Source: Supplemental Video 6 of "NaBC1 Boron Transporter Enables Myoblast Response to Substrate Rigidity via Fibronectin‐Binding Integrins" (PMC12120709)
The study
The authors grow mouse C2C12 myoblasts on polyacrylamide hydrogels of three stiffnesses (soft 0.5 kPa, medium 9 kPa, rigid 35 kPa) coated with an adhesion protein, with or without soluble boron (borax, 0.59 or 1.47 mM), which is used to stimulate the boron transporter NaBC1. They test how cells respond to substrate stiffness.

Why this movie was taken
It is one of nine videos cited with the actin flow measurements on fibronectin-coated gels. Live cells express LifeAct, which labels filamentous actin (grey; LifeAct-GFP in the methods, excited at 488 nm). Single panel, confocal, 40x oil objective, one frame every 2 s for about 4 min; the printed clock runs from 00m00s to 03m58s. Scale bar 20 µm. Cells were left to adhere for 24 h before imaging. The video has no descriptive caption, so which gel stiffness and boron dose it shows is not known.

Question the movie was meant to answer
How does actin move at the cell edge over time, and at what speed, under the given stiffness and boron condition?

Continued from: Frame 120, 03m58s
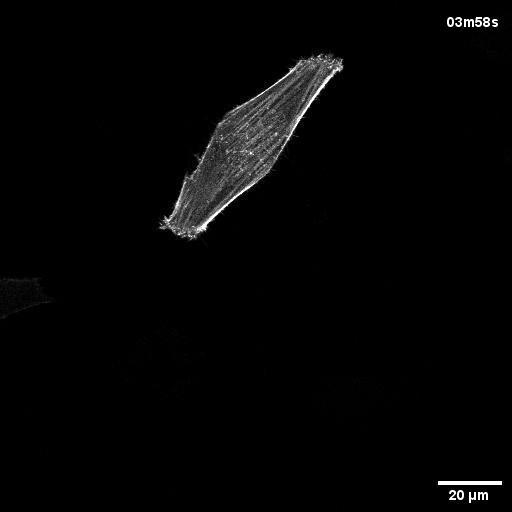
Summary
This C2C12 myoblast grips fibronectin at its two ends and probably pulls on the gel through axial stress fibres and thick actin cables along its inward-curving flanks. From 00m00s to 03m58s that frame hardly moves, so anchorage appears to balance tension. At the upper end, LifeAct-labelled rim puncta slide slowly inward throughout while most of the edge stays put, so polymerisation there probably replaces what flows back. The lower end drifts much less. Small protrusions come and go: a lower spike shortens by 1–2 µm at about 38–48 s, another grows by 1m40s and shrinks by 2m18s, and the upper corner withdraws, re-extends by about 0.8 µm between 1m20s and 2m02s, then withdraws again.

Inside the cell, actin changes site by site. A cluster above the lower end dims from about 2m08s to below half by 2m54s, two lower-body puncta about 4 µm apart come and go in turn after 2m28s, and a patch near the flank more than doubles its actin by 3m20s, compacts by 3m32s and then slowly loses signal. Stress fibres repeatedly soften and sharpen along unchanged lines, which is probably focus drift. Fibre sharpness therefore does not report contractility here.

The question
The movie gives a speed for this one cell. At the upper end, actin moves inward at about 0.3 µm/min on average, with single puncta mostly at 0.3–0.8 µm/min and briefly nearly 2 µm/min at one shoulder around 2m00s. At the lower end the drift is about 0.1 µm/min, while the axial fibres do not drift (about 0.01 µm/min). These are speeds of bright puncta; dimmer actin between them could flow faster. They fall within the lamellum range reported for other spreading cells (0.05–2.5 µm/min, PMC2535565). Slow flow would fit an engaged clutch, weak contraction or slow assembly, and the movie cannot separate these. With gel stiffness and boron dose unknown and one cell shown, no effect of either can be inferred.

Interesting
1. The two ends differ: rim actin flows inward at the upper end about three times faster than at the lower end, although neither has a broad lamellipodium. The upper end may be turning actin over more, and could become a front or a retracting end. I am fairly confident of the difference, but not of its meaning. Paxillin imaging with traction microscopy over hours would test whether adhesion strength differs between the ends.

2. A row of actin puncta crosses the stress fibres at mid-body and is recognisable at the same place at 1m42s, 2m24s and 3m54s. One bright punctum creeps about 1 µm along it in the first 108 s. The row may mark a lasting structure, perhaps at the nuclear margin. I am moderately sure it persists, but its identity is a guess. Z-stacks with nuclear and nuclear-envelope markers would test this.

3. A lower-body punctum appears at about 2m28–2m32s, dims by 2m44s, brightens again by 3m00s and fades by 3m24s, creeping by about 0.6 µm or more; a second arises about 4 µm away at 3m18s and fades by about 3m44s. Creeping makes a fixed adhesion less likely than an endocytic patch or vesicle. I am moderately confident in the cycling, less in the cause. Fast z-stacks with clathrin light chain would test it.

